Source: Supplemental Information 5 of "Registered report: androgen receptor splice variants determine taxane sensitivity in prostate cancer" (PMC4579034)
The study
The original work compared full-length androgen receptor (AR) and two of its splice variants, ARv567 and ARv7, in prostate cancer: their association with microtubules, their location in cells treated with drugs that stabilise or destabilise microtubules, and xenograft growth under the taxane docetaxel. The report itself plans only the xenograft test and Western blots.

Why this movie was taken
Probably to follow the location of an AR form in a cell over time. One cell is shown in a single panel, in green fluorescence on a dark background. The green signal is probably a fluorescently tagged AR form, but which form, the cell line, and whether any drug was added are not stated. There are 11 frames; the frame interval and total duration are not given and no clock is printed. Scale bar 10 µm.
Question the movie was meant to answer (inferred): where in the cell is the green signal, and does its distribution or brightness change over the movie?

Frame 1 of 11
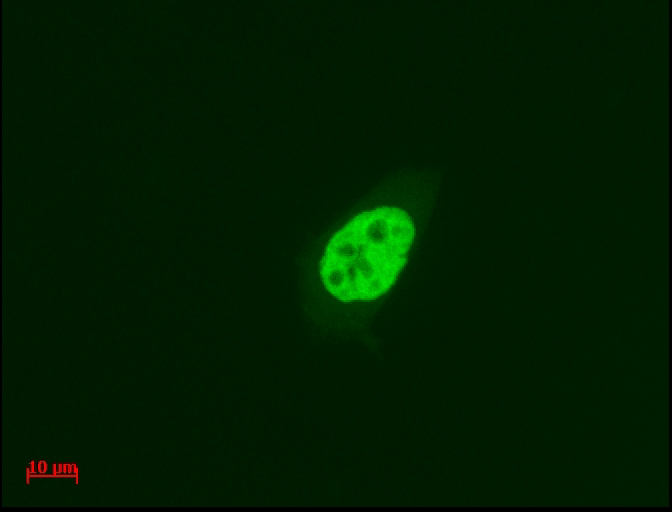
The androgen receptor (AR), if that is the tagged protein here, is at this moment held almost entirely in the nucleus of a single cell. The nucleus, about 22 µm long, is far brighter than the cytoplasm, where a faint haze outlines a cell body that tapers at its upper end and is blunt at its lower end. A thin process leaves the right-hand corner of the blunt end, and two very faint strands leave the left flank. Within the nucleus the protein spreads through the nucleoplasm but is largely kept out of several rounded compartments, most likely nucleoli; smaller dim patches may be nucleoli partly out of focus or dense chromatin.

From other work, full-length AR without hormone stays mostly in the cytoplasm; androgen binding drives it into the nucleus, with microtubules proposed as tracks, and AR-V7 enters without hormone or microtubules [PMC9398446]. Whether ARv567 import needs microtubules is disputed between studies [PMC9398446, PMC4695123], which matters for taxanes.

This distribution therefore fits either a variant or hormone-activated full-length AR, and cannot tell them apart. As a single snapshot it also cannot say how the state arose: import outpacing export, or retention on chromatin, would look the same. The later frames can show whether this nuclear pool stays, leaves, or is redistributed, although fading could also come from photobleaching.

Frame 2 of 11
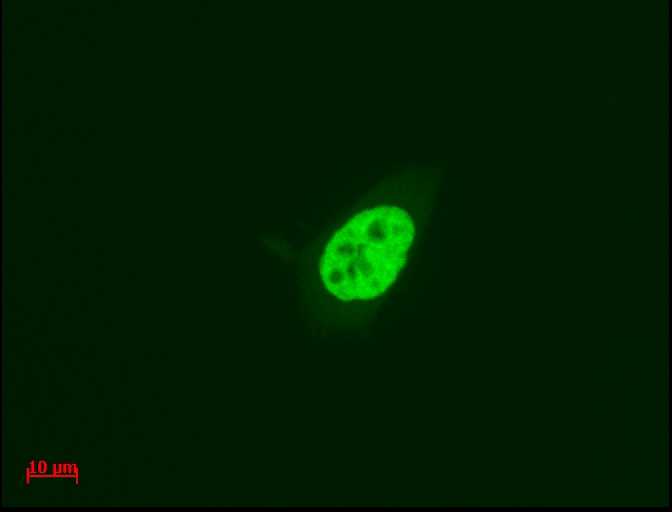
The cell keeps its tagged receptor in the nucleus while its edge changes shape. The nuclear pool is as bright as before or slightly brighter, still spread through the nucleoplasm and thin in the same rounded compartments. Those compartments hold their size and arrangement, as expected of nucleoli in a nucleus that is neither rotating nor reorganising, and there is no sign yet of export or photobleaching.

At the periphery, the thin process at the right-hand corner of the lower end shortens to a small stub. On the left flank, the lower of the two faint strand sites now carries a broader protrusion about 7 µm long, and the upper strand shows more clearly about 4 µm away. Probably actin-driven extension and retraction is at work, with the small cytoplasmic pool of receptor simply filling the new protrusion and revealing it. A narrow, dim neck joins the protrusion to the cell body, so its base is probably thin or out of focus, and a focus shift could account for some of the change.

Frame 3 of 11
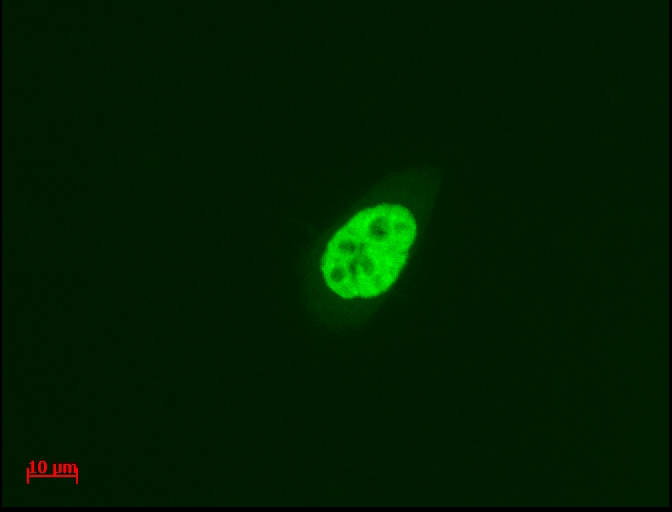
The cell loses its broad protrusion on the left flank while the nuclear receptor pool stays where it was. The upper strand persists at similar strength and sits on a wider base, and the lower end of the cytoplasm looks slightly shorter and rounder, the stub at its corner almost gone. A broad extension that does not last between frames fits a protrusion that failed to form lasting adhesions and was pulled back, although lifting out of the focal plane would look the same. A small, very faint projection appears on the opposite side, beside the nucleus.

The nucleus shifts about 0.5 µm and its nucleoli move with it, keeping their spacing, so it is probably being nudged as a unit by the cytoskeleton. A thin receptor-poor line now runs inward from the notch in its lower edge, possibly a fold of the nuclear envelope brought into focus. The cytoplasmic haze has not brightened and the nucleus has not dimmed, so there is still no evidence of net export.

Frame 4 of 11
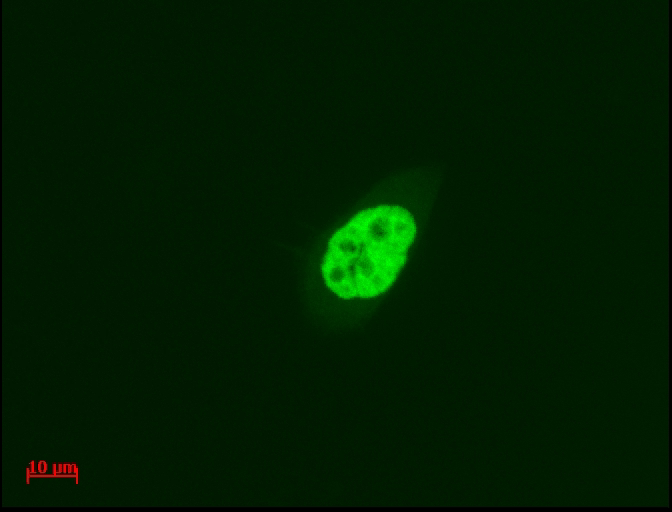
The cell again shows a process at the lower strand site on its left flank, where the broad protrusion stood in frame 2. This time it is a thin, straight process about 6 µm long, a few micrometres below the upper strand, which is fainter but still in place. A process like this is probably an actin-based filopodium or a retraction fibre left under tension. Its return to the same site suggests that some part of the earlier protrusion, or its adhesion, persisted out of view, so this need not be new growth. The flank therefore stays active while the broader cell body keeps its shape.

The nucleus keeps its receptor pool, but its outline softens into a shallow dent, about 0.3 µm deep, along the upper-left side. The receptor-poor line from the lower notch persists, which favours a real fold or groove in the envelope over a passing focus effect. Cytoskeletal pull or pressure could produce such small deformations, though a slight focus shift could too. The nucleoli keep their arrangement and nuclear brightness is essentially steady, so import, export and retention still appear balanced.

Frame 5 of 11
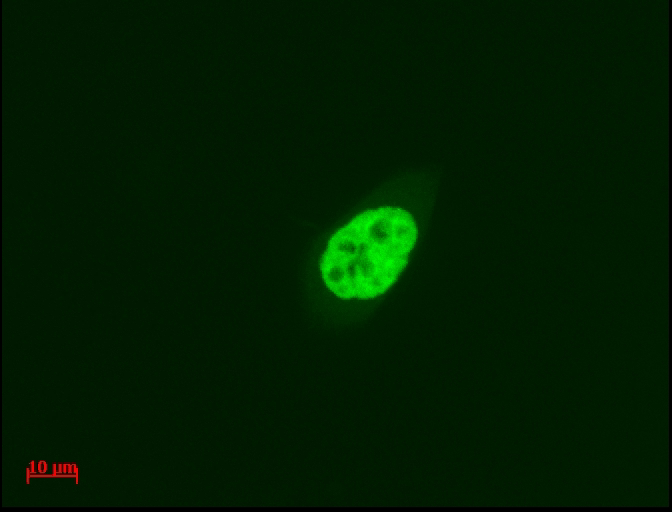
The cell loses sight of its lower flank process, while the upper strand shows more clearly again. The two brighten and fade independently, as expected of separate filopodia or retraction fibres. The upper one has lasted across several frames, perhaps because its tip is anchored, but thin processes could also be drifting in and out of focus. The margin of the lower end draws in by roughly half a micrometre, a small retraction if it is not a focus effect.

The nucleus turns by about 2–4° as a unit, its larger nucleoli keeping their spacing, which fits a small cytoskeletal torque on the envelope. The shallow upper-left dent is still there. The receptor-poor line toward the lower notch fades into shorter patches, so my earlier preference for a fixed envelope fold is less secure: a shallow groove may be relaxing, or the focal plane may have moved slightly. The receptor pool stays nuclear at similar brightness, with no matching rise in the cytoplasm, so there is still no sign of net export.

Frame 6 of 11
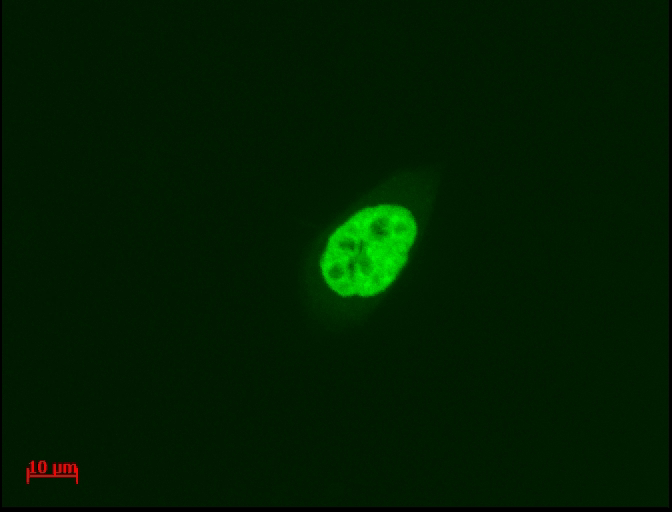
The receptor stays in the nucleus while the nucleus and the lower end of the cell shift together. The nucleus moves about 0.5 µm toward the upper, tapering end, carrying its nucleoli in the same arrangement, and the lower cytoplasmic margin draws in by a similar amount while the tapering tip stays put. A shared shift with a fixed tip is not explained by movement of the stage; it fits a mild contraction of the blunt end that carries the nucleus along, although cause and effect cannot be separated here.

The receptor-poor patches near the nuclear centre sharpen again into short, narrow streaks, and the lower notch is slightly clearer. Their return suggests that the groove proposed earlier had not simply relaxed; a persistent fold or chromatin boundary moving in and out of focus is more likely. The upper flank strand is fainter.

Neither nuclear nor cytoplasmic signal changes noticeably, so nuclear retention continues without evidence of net export. Balanced shuttling would look the same, because bulk brightness cannot reveal exchange of individual molecules.

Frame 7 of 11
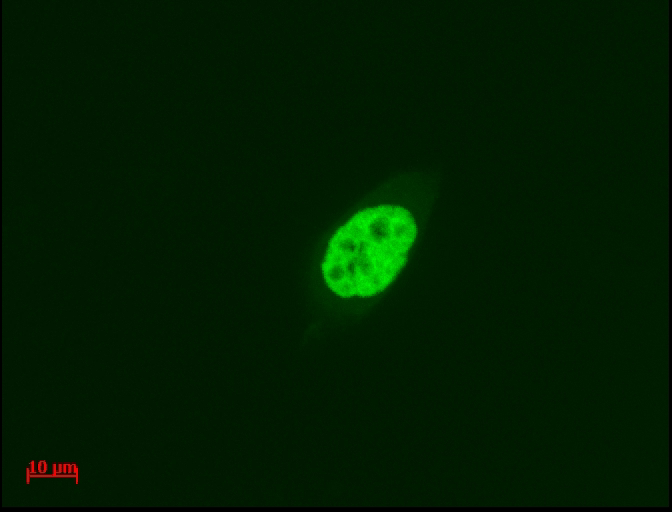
The cell reshapes its lower end from a broad, rounded margin into a narrower taper, with a process about 5 µm long at its left-hand corner. The lower margin beside the process draws in by roughly half a micrometre at the same time, while the upper tip hardly moves. A change like this fits actomyosin pulling in the margin while one corner extends, or stays anchored as the cytoplasm retracts around it and leaves a tail.

This is not the process seen in frame 1: that one left the opposite corner of the lower end, about 9 µm away at its base, and pointed the other way. A small focal shift toward the substrate could still have helped bring the new one into view. Its faint signal probably reflects receptor filling the available cytoplasm, not transport into the process.

The nucleus barely moves, and its nucleoli keep their arrangement, although the central streaks soften again, as a focus change would predict. The receptor remains overwhelmingly nuclear despite the change in cell outline, with no clear loss to the cytoplasm.

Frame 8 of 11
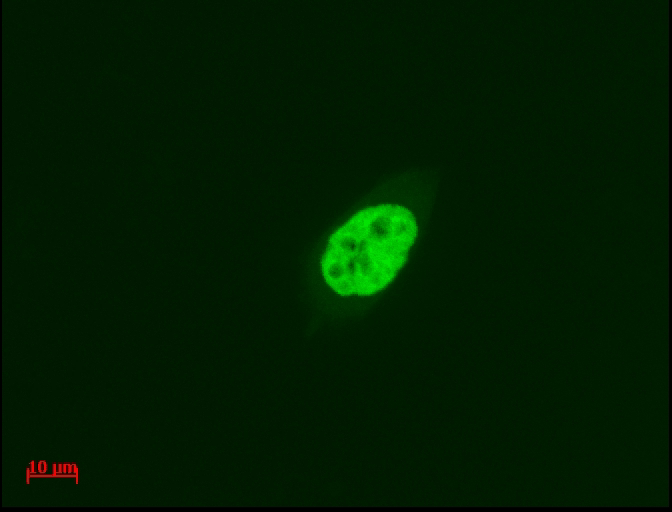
The cell draws its lower-left process partly back. The tip of the process sits about 2 µm closer to the nucleus, and its base now merges into a short cone of cytoplasm. A tail like this probably shortens as actomyosin pulls it in after its tip adhesion loosens, with the small cytoplasmic receptor pool moving along with the cytoplasm. Loss of the thin far end from focus would look similar.

The margin beside the tail stays drawn in and the upper tip keeps its place, so the change is local to the tail. No strand is visible on the left flank.

The nucleus shifts by well under 1 µm, and its nucleoli keep their arrangement while the narrow central streaks sharpen slightly, again consistent with a small focus change. The receptor stays nuclear, its signal only about 3% lower, with no convincing gain in the cytoplasm. Nuclear retention therefore continues to be insensitive to these changes at the cell edge.

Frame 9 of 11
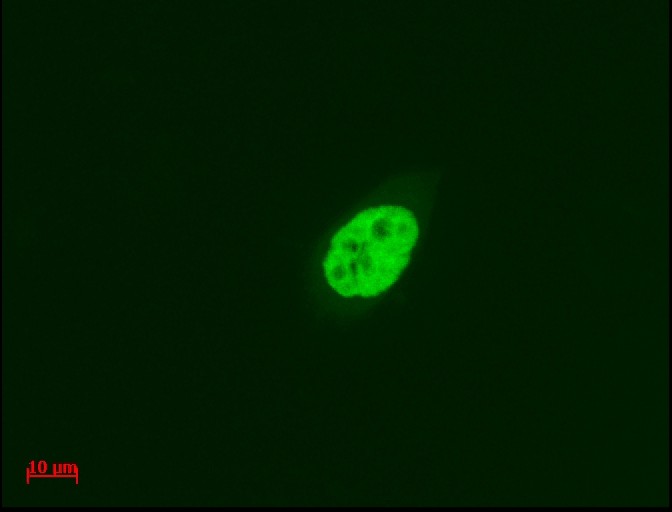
The cell loses its lower-left tail from view, leaving a rounded margin that is still drawn in, just as a fine strand shows again near the lower strand site on the left flank. The tail was seen only in frames 7 and 8, so its loss could be completion of the retraction that began in the last frame, or departure from the focal plane. A small, faint projection beside the nucleus on the right reappears where one was glimpsed in frame 3, so it is probably another thin process anchored at a fixed site.

The nucleus shifts about 0.5 µm away from the left flank with its nucleoli in the same arrangement. Its upper-left dent deepens to about 0.4 µm, and the receptor-poor streak again reaches toward the lower notch, which fits a persistent fold returning to focus or being pressed further in. The receptor stays nuclear at similar brightness, with no convincing cytoplasmic gain, so there is still no evidence of net export.

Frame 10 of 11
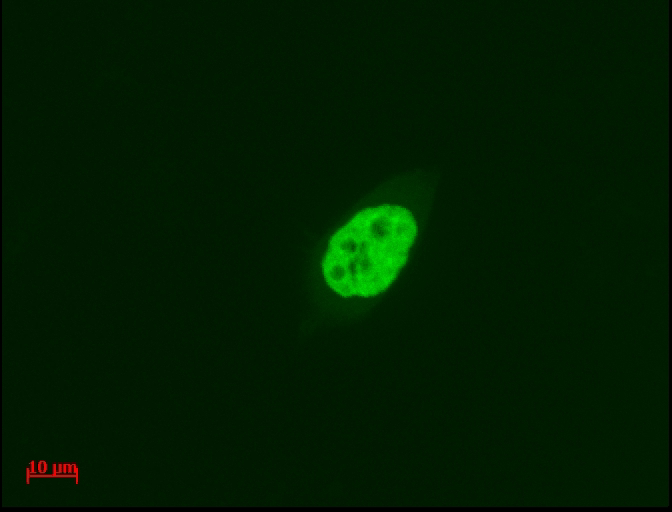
The cell shows its lower-left tail again, a faint extension about 4 µm long on a tapering base, at the same corner as in frames 7 and 8. Its return to one site favours a lasting, probably adhesion-anchored process over new growth each time. Short remnants of both flank strands are visible together on the left, while the faint projection on the right is out of view again. The lower margin beside the tail has not moved back out, so the recovery is confined to the tail.

The nucleus drifts back by about 0.3 µm with its nucleoli in register, cancelling much of its last sideways shift, as expected of jitter around its position. Its receptor signal is about 4% dimmer than in the last frame, continuing a slow decline that has reached about 11% since frame 4, yet the cytoplasm shows no matching rise. Photobleaching or a gradual change of focal plane could account for this, and it gives no evidence of export. The receptor remains predominantly nuclear.

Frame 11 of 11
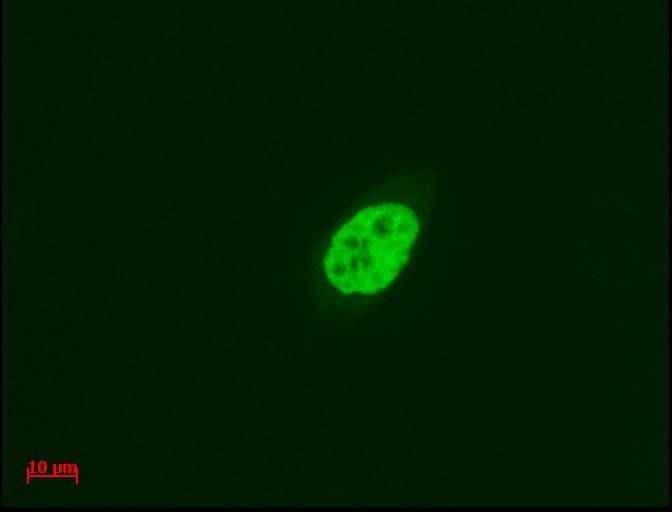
The receptor ends the movie concentrated in the nucleoplasm and thin in the same nucleoli. Nuclear brightness is about 1% below frame 10, so the slow dimming has not reversed; it stands about 12% below its frame 4 peak, though only about 4% below frame 1. The cytoplasm is no brighter than at the start, so bleaching or a changing focal plane explains the loss better than export.

The cell draws its lower end in by nearly another micrometre, bringing the retraction since frame 1 to about 3 µm, and the nucleus moves about 0.6 µm further toward the upper tip, 1.4 µm in all. The tip itself has not moved. This points to the blunt end retracting with the nucleus following, probably by actomyosin contraction. The upper-left dent is at its deepest, about 0.5 µm, as if the envelope were being pressed or pulled there. The tail and flank strands are almost lost from view, through retraction or focus.

Across the series, nuclear retention outlasts every change at the cell edge. This fits chromatin binding or balanced import and export, but without the AR form, treatment or time scale it cannot show whether microtubules matter here. In other work, nuclear AR exchanges within seconds [PMC9398446], so the steady pool need not be a static one.

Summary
The cell holds its tagged receptor, probably an AR form, in the nucleus from frame 1 to frame 11. The receptor fills the nucleoplasm but is thin in rounded compartments, probably nucleoli, and only a faint pool occupies the cytoplasm. Chromatin binding, or import matched by export, could maintain this state; the movie cannot separate them.

Around this stable pool, the blunt lower end of the cell withdraws by about 3 µm, a little at a time, while the tapering upper tip stays in place. Thin processes come and go at fixed sites, through real movement, focus shifts or both: one at the lower-right corner in frame 1, a stub by frame 2; a separate tail at the lower-left corner in frames 7, 8 and 10; two strand sites on the left flank, the lower of which bears a broad protrusion in frame 2; and a faint projection on the right in frames 3 and 9.

The nucleus jitters by up to about 0.6 µm per frame, with its nucleoli roughly in register, and drifts 1.4 µm in all toward the upper tip. It also turns by a few degrees, most clearly between frames 4 and 5. Its upper-left outline, only faintly concave in frame 1, is clearly dented in frames 9 and 11. Times are frame numbers because the interval is unknown.

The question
The movie answers the inferred question clearly for location: the signal is overwhelmingly nuclear in all 11 frames. For change, the distribution holds but brightness does not stay constant: mean nuclear signal rises about 9% to frame 4, then falls about 12% to frame 11. The cytoplasm shows no matching gain, so net export is not supported; bleaching or a slow change of focal plane is likelier. No pixels are saturated, so clipping does not hide a change, although small exchanges of receptor would not be seen.

The movie does not show how the receptor reached the nucleus, which AR form it is, or whether microtubules or a drug matter. One cell, without a matched control or time scale, cannot test those.

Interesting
1. The lower end retracts as the nucleus moves toward the upper tip. Because the tip stays put, stage movement does not explain this. It might be rear retraction or the start of rounding, with actomyosin drawing in the blunt end and leaving the lower-left tail behind. Confidence is fairly high for both movements and low for their cause. Longer imaging with a membrane marker, with and without myosin inhibition, would test it.

2. The upper-left dent deepens from about 0.2 µm in frame 1 to about 0.5 µm in frame 11, while a receptor-poor streak repeatedly reaches toward the lower notch. This could be an envelope infolding, perhaps pressed by the cytoskeleton. Confidence is moderate for the dent, which is close to the resolution limit, and low for the cause. Lamin labelling with z-stacks, then actin or microtubule disruption, would test it.

3. The receptor stays thin in the same rounded compartments throughout, whereas the central streaks vary. The compartments may be nucleoli offering few binding sites, and the streaks folds or dense chromatin. Confidence is fairly high for nucleoli, low for the streaks. Fibrillarin and DNA labelling would identify them. Photobleaching recovery could also help identify the AR form: in other work, nuclear AR-V7 recovers in about 4 s and hormone-bound full-length AR in about 8 s [PMC9398446].

